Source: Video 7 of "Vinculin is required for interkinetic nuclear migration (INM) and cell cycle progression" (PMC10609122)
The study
The authors knock down vinculin, an actin-binding protein, in neural stem cells of the chick embryonic neural tube. They test what it does in the actin cytoskeleton, in nuclear movement along the apicobasal axis (interkinetic nuclear migration) and in the cell cycle.

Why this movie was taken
It is one of a set comparing nuclear movement in control slices, slices given the myosin II inhibitor blebbistatin, and vinculin-knockdown slices. Embryos were electroporated at stage HH12 with shVCL (vinculin shRNA), membrane GFP (green, cell outlines) and H2B-RFP (magenta, nuclei). After 8–10 h the neural tube was cut into 250 µm slices, cultured with DMSO (the vehicle) and imaged by confocal microscopy, 40× objective. Only electroporated cells are labelled. Single panel: apical at left, basal at right, as printed. The blue line is the track of one recorded nucleus. One image every 5 min; printed clock (h:min) 00:00 to 10:10. No scale bar. The caption's reference to the stills figure seems to be a misprint.

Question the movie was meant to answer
How do nuclei move along the apicobasal axis when vinculin is knocked down, how fast and how directly?

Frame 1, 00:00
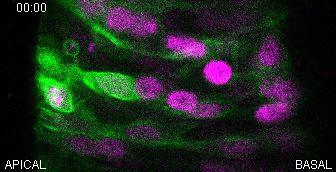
The chick neural tube at this stage is a pseudostratified epithelium. Each neural stem cell is a thin column normally spanning the wall, anchored apically by adherens junctions and basally at the basement membrane, with its nucleus swelling the column wherever it sits. In neural progenitors generally, the nucleus moves basally in G1, spends S phase away from the lumen, returns in G2 and divides at the apical surface. Actomyosin and microtubule motors, plus crowding by neighbours, are thought to share this work. Vinculin links junctional and adhesion complexes to actin, so its knockdown tests whether that link sets the speed and directness of nuclear travel.

At the start, H2B-RFP nuclei are spread through the whole wall, so the tissue remains pseudostratified and its cells are out of step in their cycles. Most nuclei are ovals stretched apicobasally, as expected in narrow columns. Membrane GFP shows one cell body against the apical surface with uneven, bright chromatin, perhaps close to mitosis, and a deeper spindle-shaped cell tapering toward the lumen. A round, very bright nucleus in the basal half could be strongly expressing, or condensed in a dying cell. No track is drawn yet, and one frame cannot show direction or a vinculin effect.

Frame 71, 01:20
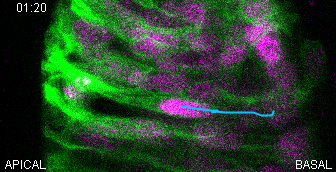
The tracked nucleus is travelling toward the lumen in steps: it starts at the basal side, goes quickly until about 00:30, nearly stops from 00:35 to 01:10, then moves again. It has crossed about a third of the wall along an almost straight path, so apical movement is still possible here despite vinculin knockdown. The direction would suit G2, when dynein on microtubules or actomyosin behind the nucleus may drive it, but nothing here reports cycle phase. During the pause a paler nucleus lies directly ahead, and at 01:15–01:20 the tracked one comes to overlap it, so crowding could explain the stop; intermittent force would fit too. The focal plane jumps at 01:15, just as the nucleus restarts, but a second recorded plane of this slice also shows it closing on its neighbour.

The membrane-GFP cell deeper in the wall also brings its nucleus apically, reaching its apical neighbour by 00:55. That neighbour still has an intact nucleus at 01:10, which weakens my guess of imminent mitosis. The bright granules nearby appear with the jump in focus, so they need not be new; they carry H2B and could be condensed or fragmenting chromatin from another cell. The round, bright nucleus fades without visible fragmentation, probably leaving focus, so death is not supported.

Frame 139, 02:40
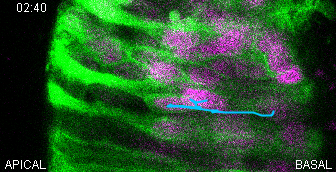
The tracked nucleus has lost part of its apical progress: it reaches about mid-wall by 01:25–01:40, then slips back basally by roughly 13% of the wall by 02:05 and hovers there, shifting sideways by 02:25. Its path is therefore no longer nearly straight. The slip begins as the paler nucleus it had overlapped re-emerges immediately on its apical side from 01:40–01:45, so crowding could explain both the stall and the detour: the tracked nucleus pushed alongside its neighbour and fell back. Weak coupling of actin to junctions or adhesions after vinculin knockdown could also let the nucleus slip, but one track without a control cannot separate these. The pair is not the product of division, because the two nuclei were already separate before they overlapped.

Nearer the lumen, a pale nucleus beside a GFP-rich process appears to travel basally from about 01:45 to 02:40, by as much as a third of the wall if it is one nucleus throughout, so neighbouring nuclei are still moving in opposite directions. If it has just left mitosis, this would suit G1, but no division is resolved. The paired bright granules shift basally along the membrane and vanish by 01:55; they carry H2B signal and so could be apoptotic fragments, although autofluorescent debris is possible.

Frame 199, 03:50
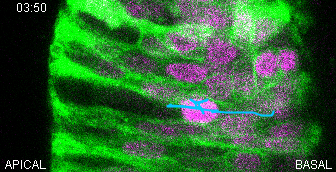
The tracked nucleus remains stalled just basal of mid-wall for another 70 minutes. It drifts slightly basally until about 03:00, then shifts sideways and returns apically, so its track folds over itself with almost no net gain. It looks rounder and more distinct from 03:45, perhaps under less lateral squeeze, but many nuclei change brightness together at 03:05, 03:30 and 03:45, so a new focal plane could explain this. Its H2B signal stays broad, without a mitotic figure.

The dim nucleus on its apical side fades by 03:30, yet the tracked one does not advance. Because the fading comes with a change of focus, the neighbour may still be there, and the dark column ahead probably also holds unlabelled cells, so blocking is not excluded. Weak or poorly directed pulling, with or without vinculin loss, fits equally well.

Other nuclei still move: an elongated neighbour slides basally, mainly after 03:35, arguing against a general arrest. Two bright nuclei stay near the basal surface; they could be differentiating neurons or non-apical progenitor nuclei.

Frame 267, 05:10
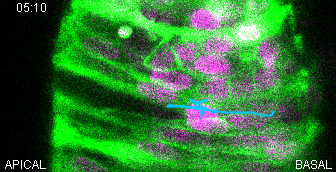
The tracked nucleus is held for another 80 minutes just basal of mid-wall. It edges apically at 04:00, slips basally by 04:30, recovers, then shifts sideways by 05:10. Each excursion is under a tenth of the wall and the net gain is near zero, so its motion now looks more like jostling by neighbours than sustained pulling. Its outline becomes angular at 05:10, from squeezing or an overlapping neighbour; no mitotic figure appears.

What is probably a single nucleus nearer the lumen advances after about 04:30, covering roughly 15% of the wall by 05:10 and stretching along its column. Apical transport therefore seems possible elsewhere in this slice, so the stall is not tissue-wide, though cycle phase and shRNA level may differ between cells.

A small round body beside the thick GFP-rich process, bulging by 04:00, stands out clearly from 04:55 with membrane GFP and H2B. It is too small for a whole mitotic cell; an apoptotic fragment is likely, which would revive the possibility of some cell death.

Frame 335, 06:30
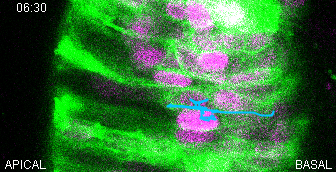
The tracked nucleus is still held just basal of mid-wall, shuttling rather than travelling. It slips basally by about 5–8% of the wall by 05:50, lingers, then returns by 06:30, with almost no net gain. Its angular outline rounds up by 05:20, so the earlier angularity was transient overlap or squeezing. At 06:30 it becomes oval as a flatter nucleus settles beside it. That neighbour has probably moved basally by about a tenth of the wall since 05:20, so the two may be pressing on each other. Such passive jostling fits the track, but weakened actin anchorage remains possible.

A weakly labelled nucleus in the dark column ahead at 06:30 supports that space being occupied.

At the apical surface, membrane GFP briefly outlines a round profile around 05:50–06:00, gone by 06:15. This could be a rounded mitotic cell, but no condensed H2B confirms it and focus shifts could mimic it. The small round body fades and reappears beside a nucleus, so its apoptotic identity remains unproven.

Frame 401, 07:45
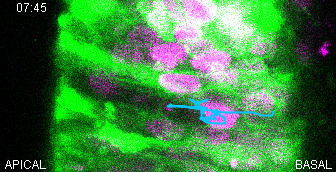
The tracked nucleus slips basally by about a tenth of the wall, mostly within the first 15 minutes, then is held there, rounded and easing back by only a few percent. The flatter neighbour beside it follows less than half as far, so this is not simply slice drift; the two nuclei slide past each other. A quick slip followed by a hold suits a squeeze or released contact better than steady transport, though weakened actin anchorage could permit it. The weakly labelled nucleus ahead also stays in place, nearer the lumen.

At the apical surface, a round profile without H2B appears at 07:00–07:25, moulding a membrane-GFP-rich cell around it, and is gone by 07:30. It is probably an unlabelled cell rounding for mitosis, although a focus shift is possible. If so, it says nothing about division after knockdown. A pale nucleus beside that GFP-rich cell appears to move basally by roughly a tenth of the wall until 07:30, so apical-side nuclei can still leave the lumen.

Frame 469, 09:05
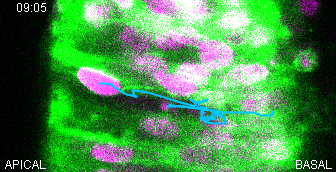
The tracked nucleus breaks out of its long stall and travels toward the lumen, covering about half the wall in 80 minutes. It is fastest until about 08:10, crossing roughly 30% of the wall in 20 minutes, nearly stops between 08:20 and 08:40 with a very slight slip back, then advances more slowly. The flatter neighbour beside it hardly moves, so slice drift cannot explain this. Vinculin knockdown has therefore not abolished strong apical transport in this cell, assuming the shRNA is effective; the earlier jostling describes only the stall.

The rounded nucleus becomes elongated, with a tapered apical end by 08:10–08:25, then plumper by 09:05. That shape would suit pulling from the front, perhaps by dynein, but squeezing through a narrow column or actomyosin pushing from behind could also produce it. The weakly labelled nucleus ahead dims as the tracked one reaches its apical side of the wall, from 08:05. Dim H2B lies basal to the tracked nucleus by 09:00, so the two may have slid past each other, but a second dim nucleus was already nearby and the exchange is not resolved.

Late G2 is plausible, but the H2B is still an intact oval short of the lumen, without a mitotic figure.

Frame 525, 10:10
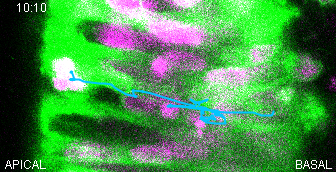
The tracked cell completes its apical journey and enters mitosis, so vinculin knockdown, if effective here, has not prevented either. Its H2B is a smooth oval nearing the apical surface until 09:25 and rounds up at 09:30. By 09:35 it is a compact, jagged mass, as expected when chromosomes condense and the nuclear envelope breaks down. The track moves little after that.

At 10:00 the chromatin forms two lobes along the apical surface, and at 10:05 it is two compact masses with a dimmer gap between them, about half an hour after condensation. This is probably anaphase with the daughters parting within the plane of the apical surface. By 10:10 the masses touch again in a bent, lobed shape, so completed separation is not shown; a turning spindle, overlapping daughters, chromosomes still aligning or a segregation problem remain possible. No cleavage furrow can be made out in the saturated membrane GFP.

This mitosis makes late G2 likely for the rapid run before 09:05. It also weakens my early G2 reading of the opening movement, more than eight hours earlier, unless G2 was greatly prolonged.

Small, bright H2B bodies deeper in the wall may be apoptotic fragments, though nothing marks death directly.

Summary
Each neural stem cell spans the wall of the neural tube, and its nucleus travels within that thin column, normally dividing at the apical surface. Here the tracked nucleus, in an electroporated cell, moves apically by about 40% of the wall by about 01:35, with pauses, and ends alongside a paler nucleus in its way. As the two separate it slips back, and it is held near or just basal of mid-wall until about 07:50. During this roughly six-hour stall it shuttles by up to about a tenth of the wall, probably jostled by neighbours, although weak pulling or poor actin anchorage could also fit. It then breaks free, covers about half the wall by 09:05, elongating on the way, and reaches the apical side. Its chromatin condenses by 09:35, so the cell enters mitosis. Two chromatin masses at 10:00–10:05 are probably anaphase, but completed separation into daughters is not shown. Other nuclei move apically or basally meanwhile, so the tissue is not generally arrested; another nucleus tracked in this same slice (Video 4) goes basally across more than half the wall.

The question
This movie answers the question partly, for one nucleus. Its movement is neither uniformly slow nor direct. Two apical runs, at roughly 25% (00:00–01:35) and 36% (07:50–09:25) of the wall per hour, flank a long stall with reversals, giving a net average near 8% per hour. Net progress is about half of the total distance travelled along the apicobasal axis. The frames at 02:40, 05:10 and 07:45 show the folded track, and 10:10 shows the completed journey. In the control movie (Video 5) one nucleus goes more directly, with net progress about 80% of its path, at roughly 24% of the wall per hour from 01:00 to 03:15, and also enters mitosis. In the blebbistatin movie (Video 6) the tracked nucleus shuttles for more than five hours with little net gain. The final knockdown run is therefore at least as fast as the control one, and the difference lies in the earlier wandering. However, the control recording starts only about three hours before mitosis, so a similar stall could have gone unseen. One nucleus per condition cannot show a vinculin effect, and Videos 4 and 7 come from the same knockdown slice. Vinculin level is not reported, slice drift adds error, and there is no scale bar.

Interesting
First, the opening apical run precedes mitosis by about eight hours. It could be passive movement before G2, or the start of a greatly prolonged G2. Elsewhere in the chick neural tube the whole cycle is taken as about 12 hours (PMC6051746), and in zebrafish retina nuclei move almost randomly outside early G1 and G2 (PMC7538155), so movement before G2 is more likely. I am confident of the timing but not of the phase. A PCNA or FUCCI reporter, imaged in control and knockdown cells, would separate these.

Second, the nucleus elongates with a tapered apical end at 08:10–08:25 as it meets a dim nucleus ahead. This could mean dynein pulling from the front, as reported for apical movement in chick neural tube (PMC6051746), actomyosin pushing from behind, or squeezing through a gap. The shape change is fairly clear, its cause is not. Imaging myosin and all nuclei, with acute dynein or myosin II inhibition, would test it.

Third, membrane GFP rises about threefold from 00:00 to 10:10 while the lumen stays dark, and in Video 4, which starts almost three hours earlier in this slice, it climbs from nearly nothing. Reporter expression is therefore probably still rising, so knockdown might also deepen during the movie and early and late runs may not be equivalent. Confidence is moderate for the reporter, because focus and saturation also affect brightness, and low for vinculin itself. A time course of vinculin staining would show this.

